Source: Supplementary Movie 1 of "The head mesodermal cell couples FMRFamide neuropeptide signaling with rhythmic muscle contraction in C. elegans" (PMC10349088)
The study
The authors use genetics, behavioural scoring and live calcium imaging in adult C. elegans to ask how the anterior body wall (neck) muscle contraction of the defecation motor program, a behaviour repeating about every 50 s, is controlled. They look at the intestine, the motor neuron AVL and the head mesodermal cell (hmc), an H-shaped cell in the neck region whose function was unknown.

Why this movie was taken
It is the wild-type reference (opening card "wild-type"). A freely moving day 1 adult expresses GCaMP6 in AVL and hmc (nmur-3 promoter) and GCaMP3 in the intestine (nlp-40 promoter). Both are calcium sensors, shown in green and brighter when calcium rises, so colour does not separate the tissues. Single panel, widefield, 20x objective, neck region near the terminal pharyngeal bulb. The methods give 4 frames per second for recording; playback speed is not stated. No clock or scale bar is known for the movie.

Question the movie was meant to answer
Does calcium change in the intestine, AVL and hmc during a cycle, and if so where, when and with what movement?

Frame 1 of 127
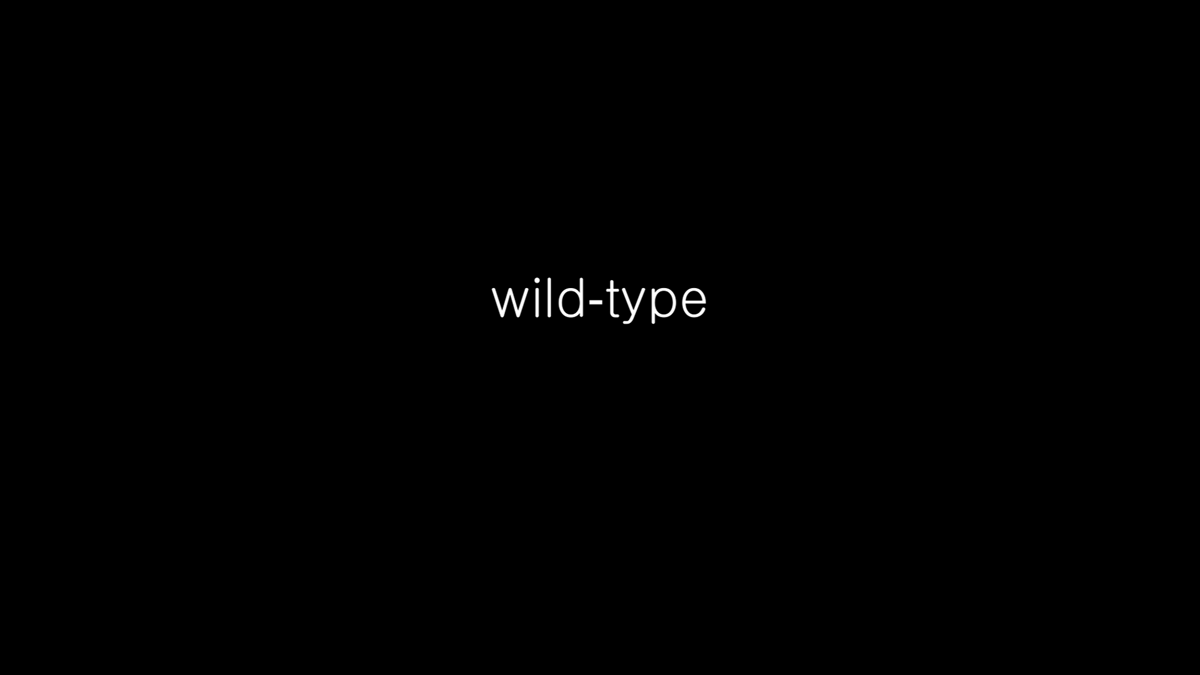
The defecation motor program of *C. elegans* is timed by the intestine, whose epithelial cells act as a pacemaker. From earlier work, IP3 receptors release stored calcium in these cells about every 50 s, and the calcium rise travels from the posterior gut toward the anterior. Posterior body wall muscles contract first; a few seconds later the neck muscles contract, squeezing gut contents near the pharynx, and then enteric muscles expel waste. The intestine secretes the peptide NLP-40, which is known to activate the motor neuron AVL in the head. How AVL's output reaches the neck muscles is the open question. The hmc is a plausible relay, because anatomical work places its arms along the neck body wall and describes gap junctions with muscle there.

GCaMP in intestine, AVL and hmc will test whether calcium rises in each, in what order, and whether a rise coincides with neck shortening. Since all three share one signal colour, the cells must be told apart by position and shape, and movement or focus could mimic a calcium change.

The worm's state is still unknown: this frame is only the "wild-type" card, telling us the signalling pathway is genetically intact, with no tissue or cycle phase visible yet.

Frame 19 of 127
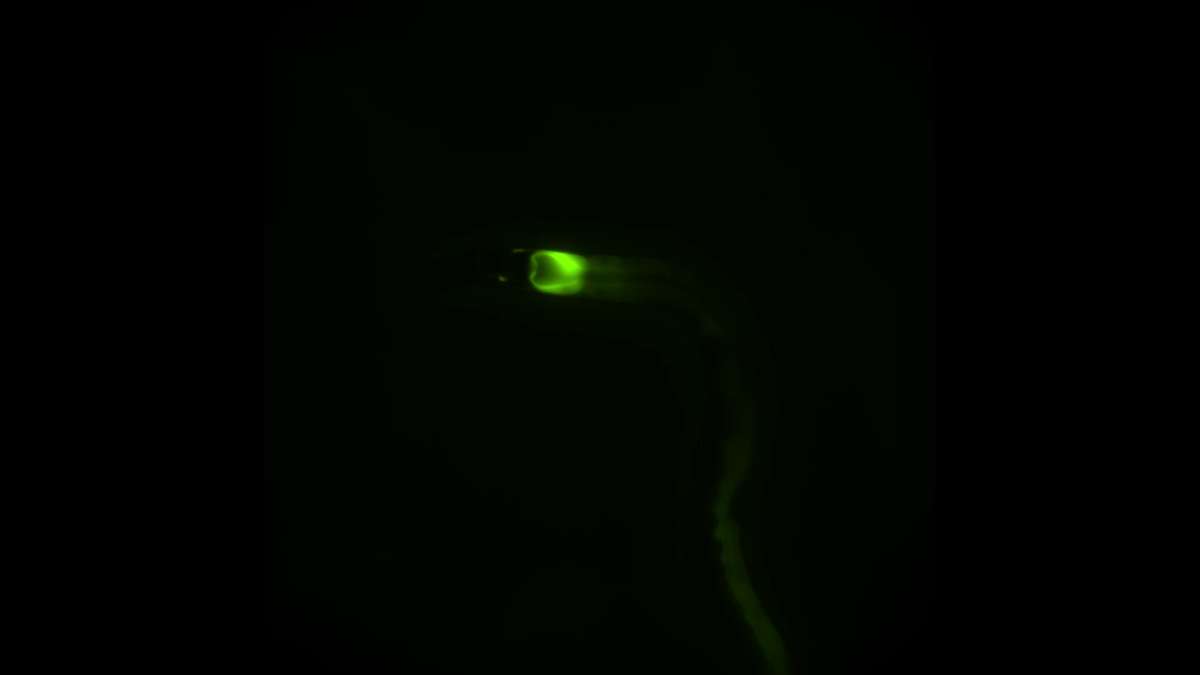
The worm is now visible, and its pacemaker tissue stands out. The most anterior intestinal cells, probably the int1 ring just behind the terminal pharyngeal bulb, have by far the strongest GCaMP signal. They form a cup whose notched front likely meets the pharyngeal-intestinal valve, and the dark centre is probably the gut lumen, perhaps holding food. The rest of the intestine is only faintly lit along the bent body.

This could mean the calcium wave has reached the anterior gut, but stronger reporter expression or resting fluorescence there would look the same, so one frame cannot set the cycle phase. Only a further rise or fall would tell us.

Two small weak spots lie ahead of the gut, on opposite sides of the dark pharynx. They are candidates for AVL and hmc, since AVL sits ventrally and the hmc body dorsally near the bulb. Neither is strongly active, and the H-shaped hmc arms are not visible, consistent with low calcium in the proposed relay. Neck contraction cannot yet be judged.

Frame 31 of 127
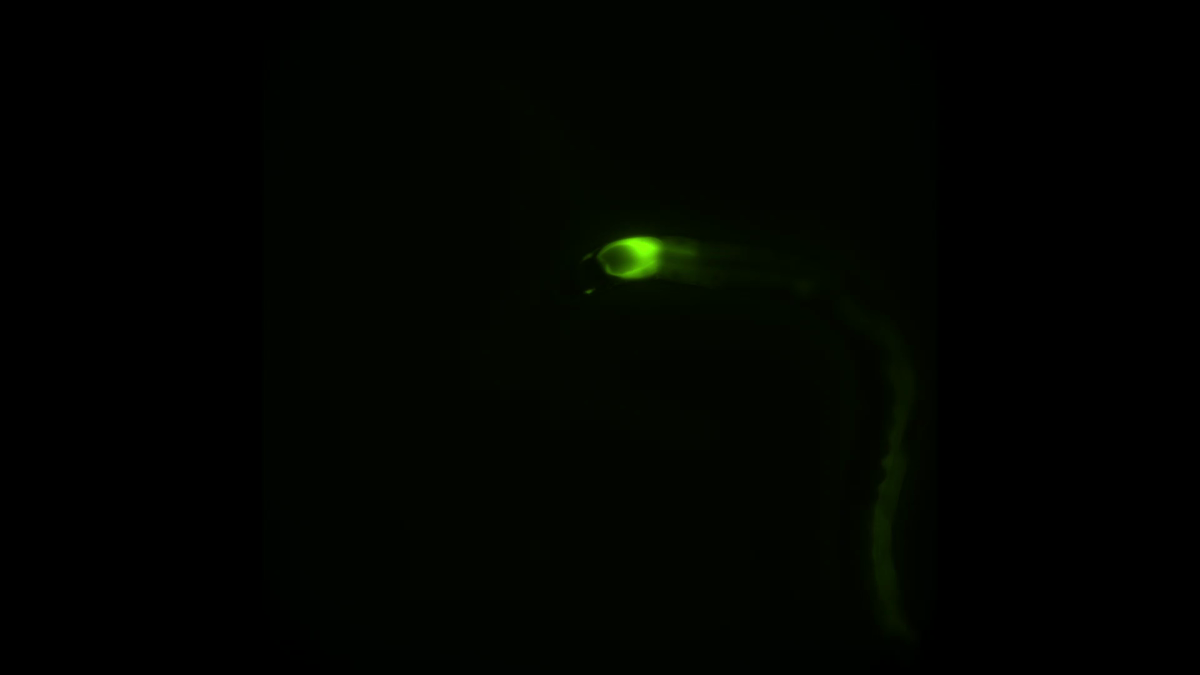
The worm is crawling forward between or before visible motor steps, and no calcium wave or neck contraction appears yet. The body bend now lies farther behind the pharynx, as expected when bending waves pass tailward during forward crawling, although the whole worm's jump across the field is probably stage tracking.

The anterior intestinal ring keeps roughly the same strong GCaMP signal, and the rest of the gut stays dim, with no front moving along it. This favours high resting fluorescence or expression in the ring over a passing wave, but a short interval cannot exclude a sustained rise.

The two head spots, candidate AVL and hmc, remain small and weak; a brief smear fits movement or focus better than activation. Both swing around the front of the gut as the head bends to one side. Their distance from the gut does not shrink together, as neck shortening would predict, so ordinary head-bending muscle activity explains this better. The gut's notched front becoming more pointed probably reflects the same bend.

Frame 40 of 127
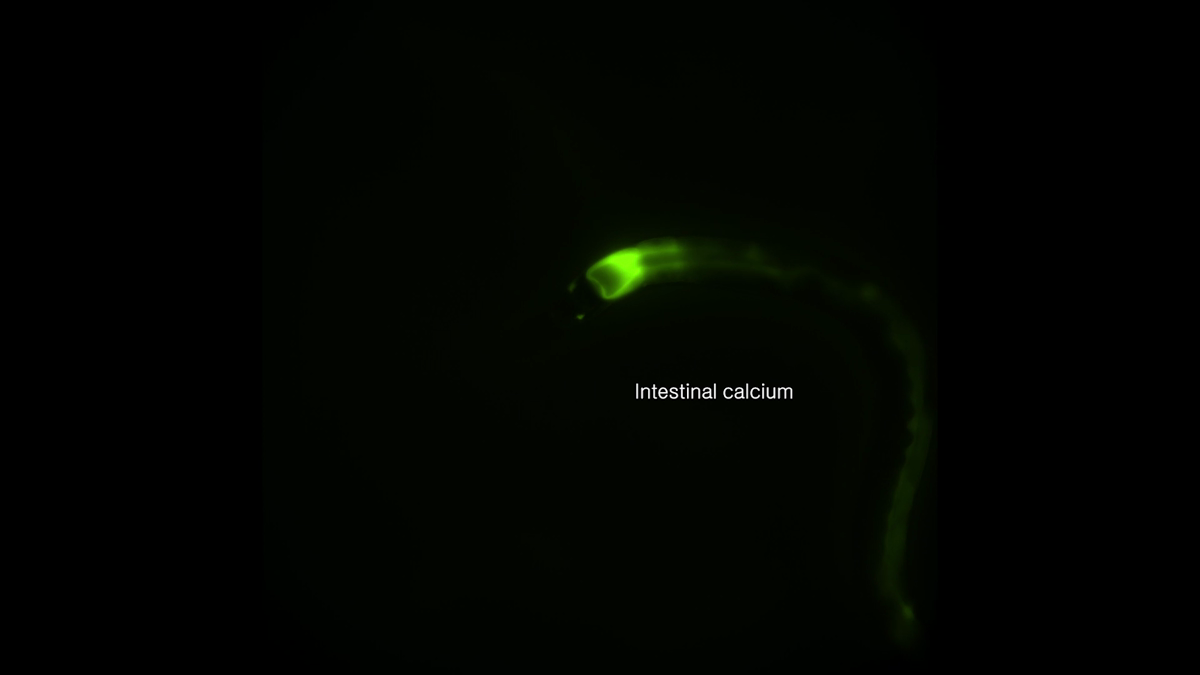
The intestinal pacemaker now starts its calcium rise, as the authors' "Intestinal calcium" label indicates, and here the front of the gut leads. GCaMP in the paired cells just behind the anterior ring brightens by about half, and the next stretch back by rather less, while most of the posterior half has not yet changed. One small new spot appears near the tail, probably in the posterior cells where earlier work places the start of the wave (PMC4657007), so calcium may be beginning at both ends. IP3-receptor release of stored calcium is the likely source. Most of the increase comes late in the interval, and body movement or a better focus could add to it.

The anterior ring also takes part: its brightest area nearly doubles. Its high starting signal therefore hid a real rise, although the brightest part is saturated and the size of that rise cannot be read. Its front becomes concave again, possibly from the bulb pressing on it or from a change of view.

The candidate AVL and hmc spots stay weak and no neck shortening is clear, so the gut is rising before any visible head response. NLP-40 release cannot be seen here.

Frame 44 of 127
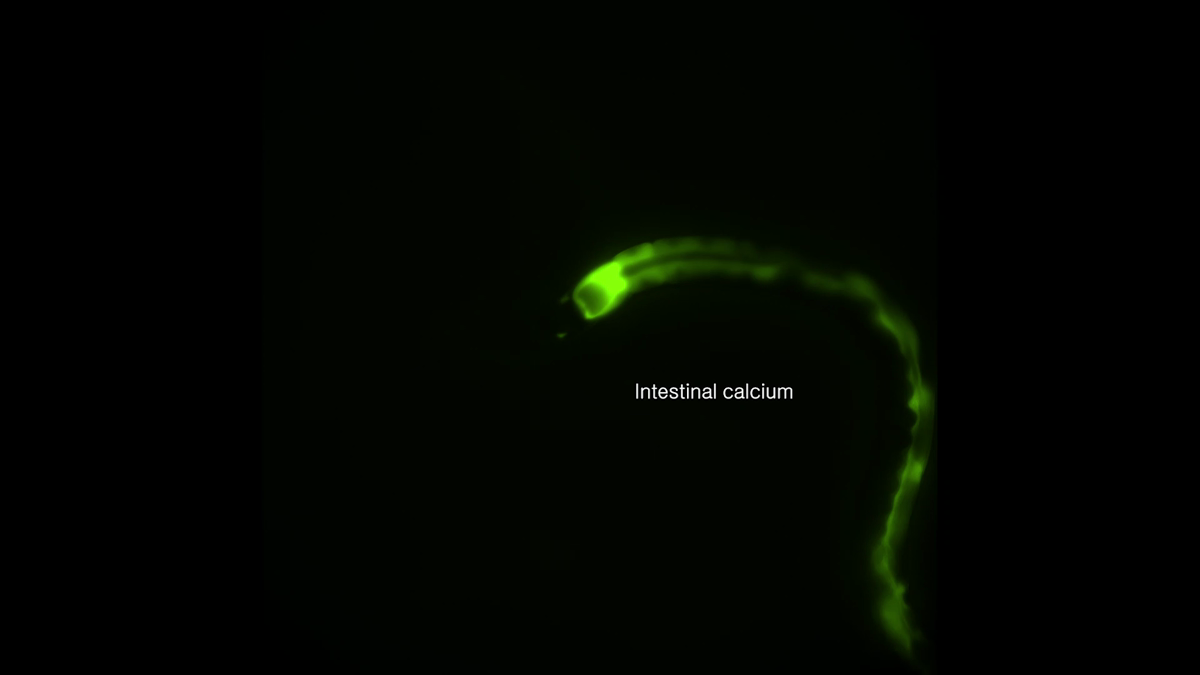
The intestinal calcium rise now recruits nearly the whole gut, and it spreads backward from the front. GCaMP first gains further in the cells behind the anterior ring and reaches into the mid-gut, with the hindmost spot growing only a little. Then the whole length brightens sharply. By the end the front cells have not quite doubled over the interval, while the posterior half has roughly tripled or more from its dim start. The larger late gain at the rear is thus a region catching up. In earlier work, innexin gap junctions carry the wave between intestinal cells as IP3 receptors release calcium, usually from the posterior forward (PMC4657007); this cycle does not show that order. Focus alone is unlikely to explain the rise, because the head spots do not brighten with the gut. Paired rows of cells now stand out around the dark lumen, and the anterior ring's brightest area also grows.

This calcium is known to promote proton release onto posterior muscles and secretion of NLP-40, neither of which is visible here. Posterior contraction is not clear. Candidate AVL and hmc remain weak; only one spot moves closer to the gut, favouring head bending over neck contraction. The gut therefore still leads.

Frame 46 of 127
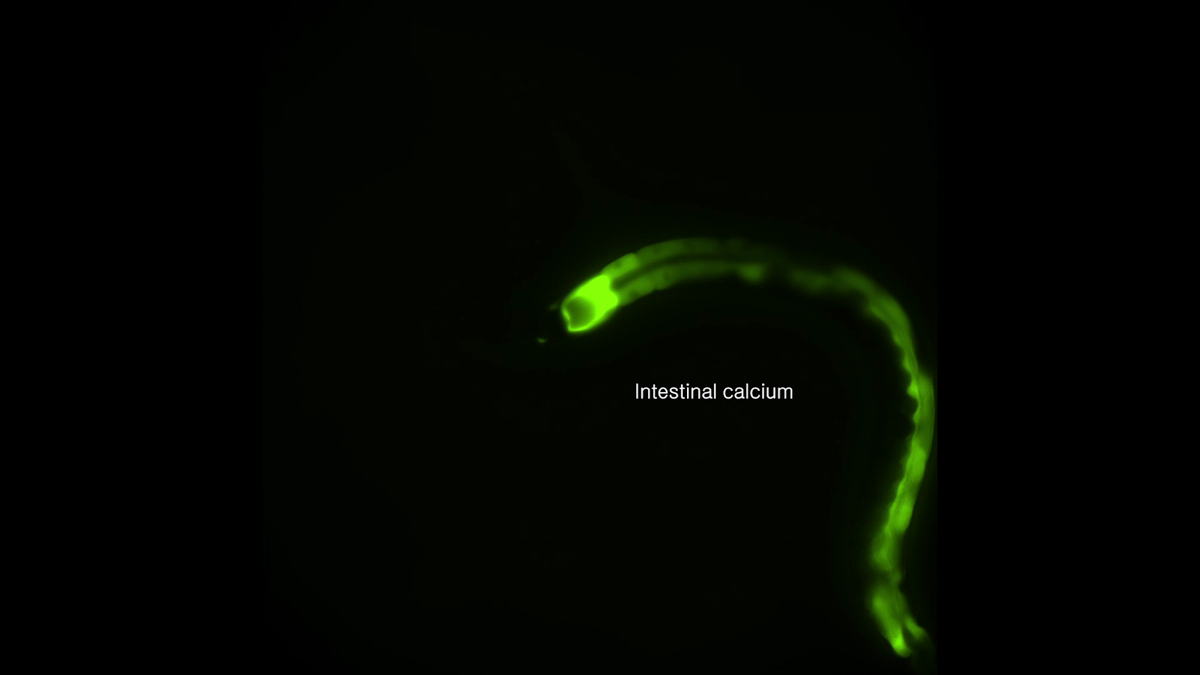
The posterior intestine now catches up with the front in the calcium rise. From mid-body to the tail, the GCaMP signal about doubles in one step, while the paired rows behind the anterior ring gain little because they had already risen. This order, front cells first and posterior cells later, is the reverse of the tail-to-head wave usually described, apart from the small hind spot that lit up early. The likely mechanism is still IP3-receptor release that reinforces itself as calcium rises, spread through gap junctions. The posterior cells also look sharper and broader, so better focus may account for part of their gain. The anterior ring keeps growing brighter too.

The broader rear gut, whose tip now shows two lobes, could also reflect early posterior body wall contraction, which intestinal proton release is known to trigger. However, the tail is not clearly drawn forward, so that contraction remains unproven.

The head advances slightly, but candidate AVL and hmc stay weak and the clearer spot keeps its distance from the gut. Any NLP-40 signal has therefore not yet produced a visible response in the head.

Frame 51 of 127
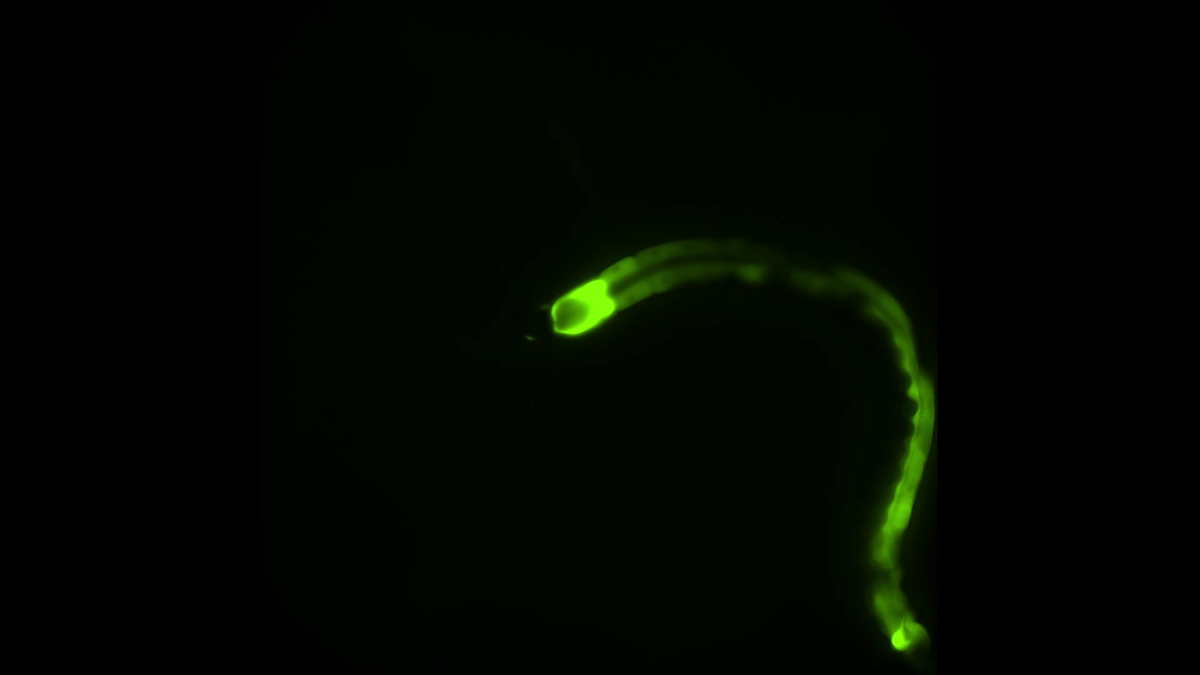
The posterior body wall muscles now appear to be contracting, which would be the first motor step of the cycle. The hindmost gut bunches into a compact, brighter knob and its end draws slightly forward while the mid-body stays put. Protons released from the calcium-loaded intestine are known to trigger this contraction. The bright knob may reflect folded, overlapping cells as much as higher calcium. The front rows of gut already dim a little and the mid-gut holds, so the body of the intestine has passed its fastest rise.

The anterior ring is still rising: its brightest area grows by about a third while the cells just behind it fall, so calcium in the most anterior cells peaks later than in their neighbours. The ring also looks longer and its dark centre larger. Part of that is the spread of its stronger signal; gut contents pushed forward by the posterior squeeze or head extension could add to it.

Candidate AVL and hmc move forward with the ring's front, keeping their spacing, and neither brightens. The neck has therefore not visibly contracted, and the head response still lags behind the gut and tail.

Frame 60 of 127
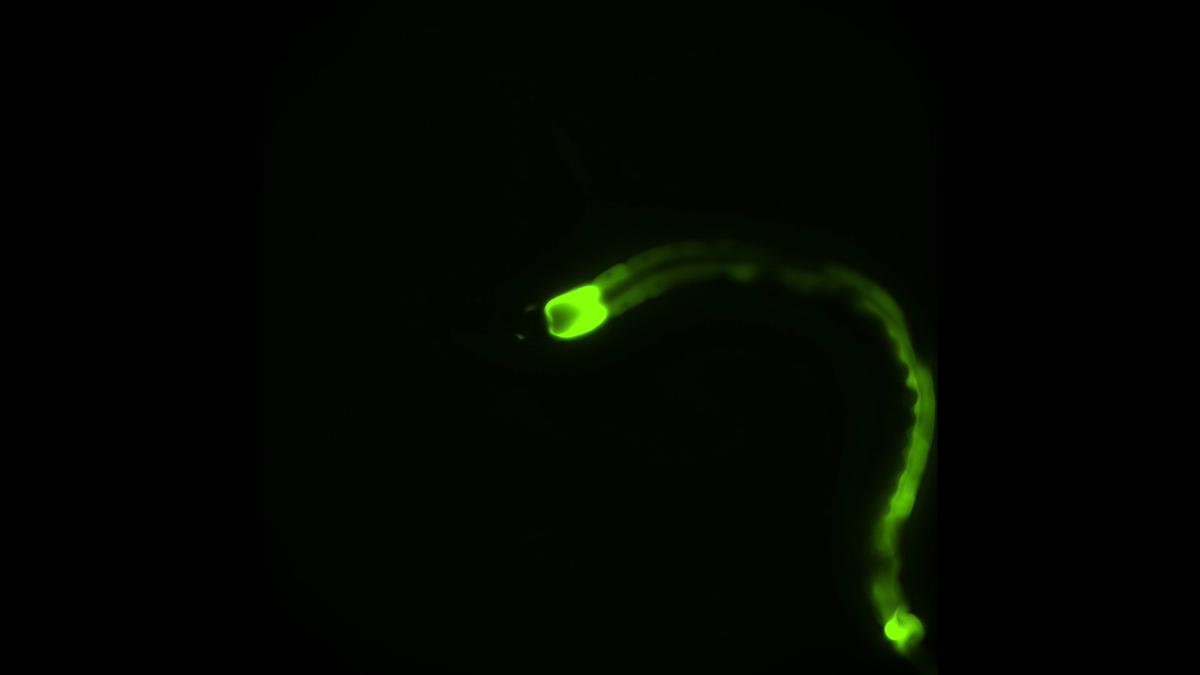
The system seems to be in the delay between the posterior and neck steps, and the most anterior gut cells now reach their strongest calcium signal. The anterior ring's brightest area grows by about another quarter and then levels off, while the paired rows just behind it dim by about a fifth. Calcium is therefore still high at the very front when it is already falling in the cells next to it. The terminal knob becomes rounder as its second lobe brightens, either from sustained calcium or from cells still folded together.

The tail moves forward, but the mid-gut and anterior ring move forward too, so slow crawling explains this better than further posterior shortening.

In the ring, the dark centre narrows and the front becomes more concave. This weakens my earlier suggestion of lumen distension; tilting, pharyngeal pressure or the ring's own stronger glow is at least as likely.

Candidate AVL and hmc stay weak. AVL keeps its distance from the gut cells behind the ring and the hmc moves slightly farther forward, so the neck has not contracted. NLP-40 from the loaded anterior gut may already be acting on AVL, but no calcium response is visible.

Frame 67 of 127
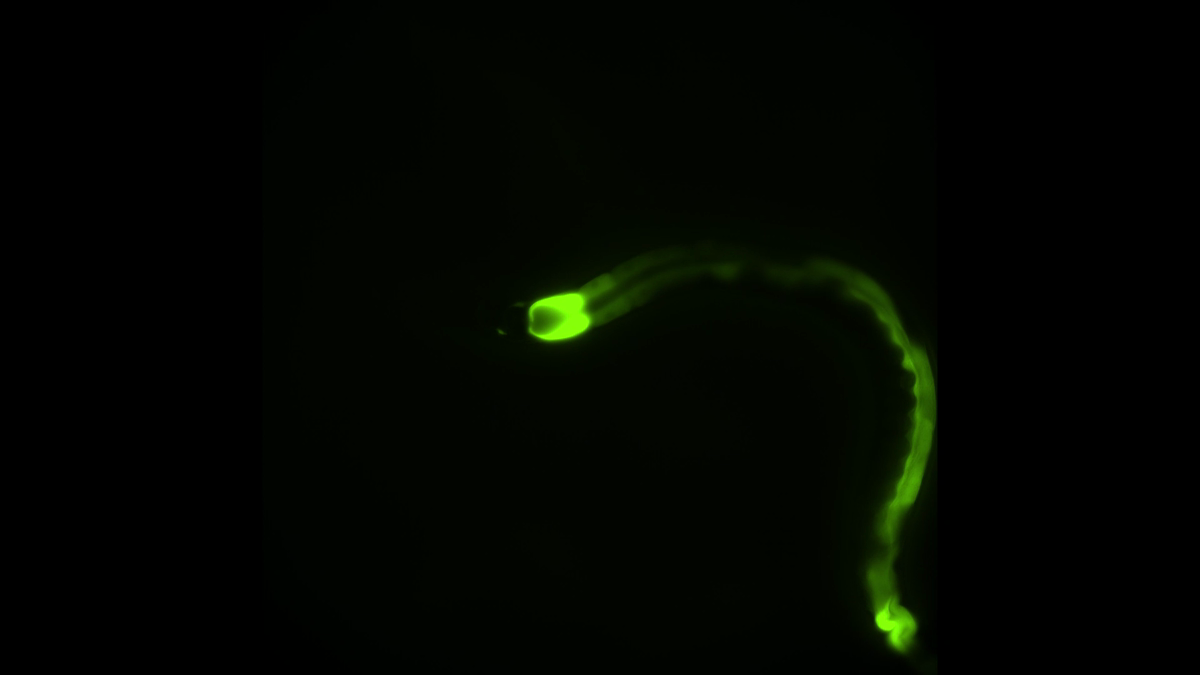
The posterior body wall muscles are probably beginning to relax while the neck has not yet responded. The terminal knob of gut opens from a compact ball into a longer S-shaped fold. The gut just ahead of it moves forward while its hind end stays nearly in place, as expected if shortening eases and the crawling body pulls the folds apart. Rolling of the tail could look similar. The folds keep a strong GCaMP signal as they separate, so overlap alone does not explain their brightness; posterior calcium probably remains high.

The paired rows behind the anterior ring dim a little further, which fits calcium being pumped back into stores there after the peak, although a small focus change could contribute.

Candidate AVL and hmc stay weak. As the ring swings and advances, one spot comes nearer its front while the other keeps its distance, which favours head bending over neck contraction. Any NLP-40 already released has still not produced a detectable calcium response in the head.

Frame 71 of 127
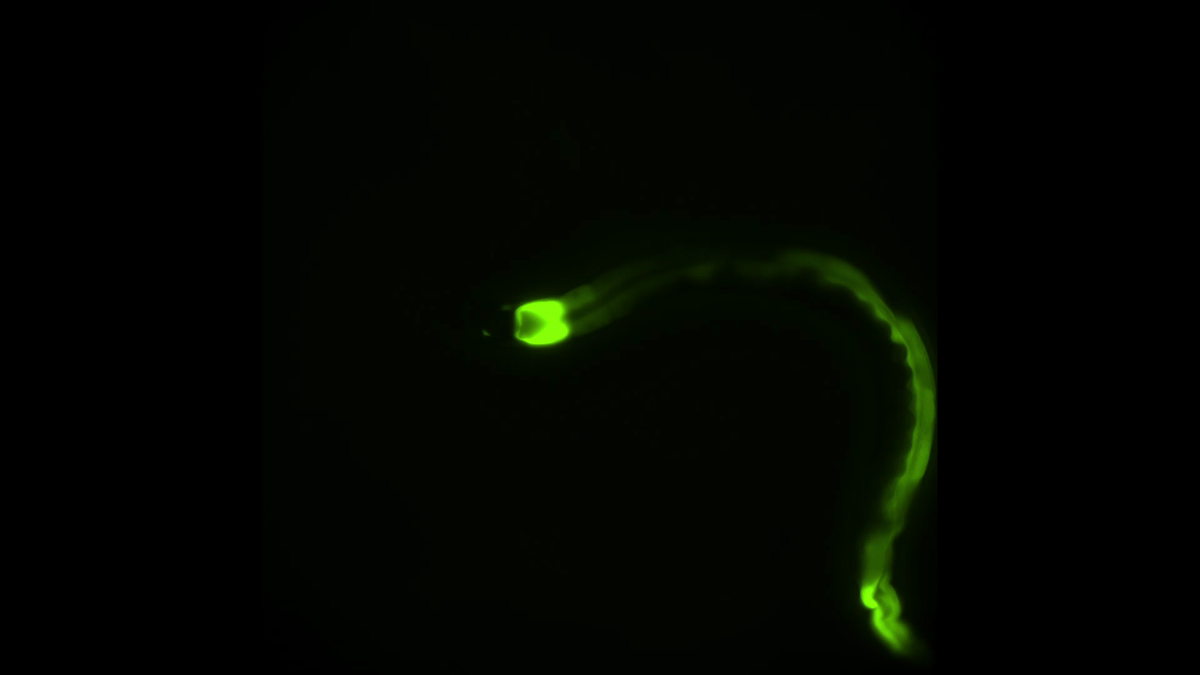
The posterior body wall muscles appear to be relaxing further, while AVL and the hmc remain without a visible calcium response. The folded hind gut opens into a longer zigzag: its front moves toward the head while its end stays almost in place. The movement is fastest late in the interval, when the rest of the body also advances, so forward crawling probably helps pull the relaxing folds straight.

Calcium in the anterior gut is now clearly falling. GCaMP in the rows behind the ring drops by almost a third, and the ring itself, which had been the last part of the gut still rising, loses brightness as well. The hindmost cells remain bright. Recovery is therefore uneven along the intestine, although body tilt could add to the difference. In earlier work the neck step follows once anterior calcium is returning to baseline (PMC4657007).

The anterior ring shortens because its rear advances more than its front. Its fading signal narrows the bright outline, so this does not establish neck contraction: candidate AVL and hmc move forward with the ring, keeping nearly the same distances from its front. Tilting could also shorten it.

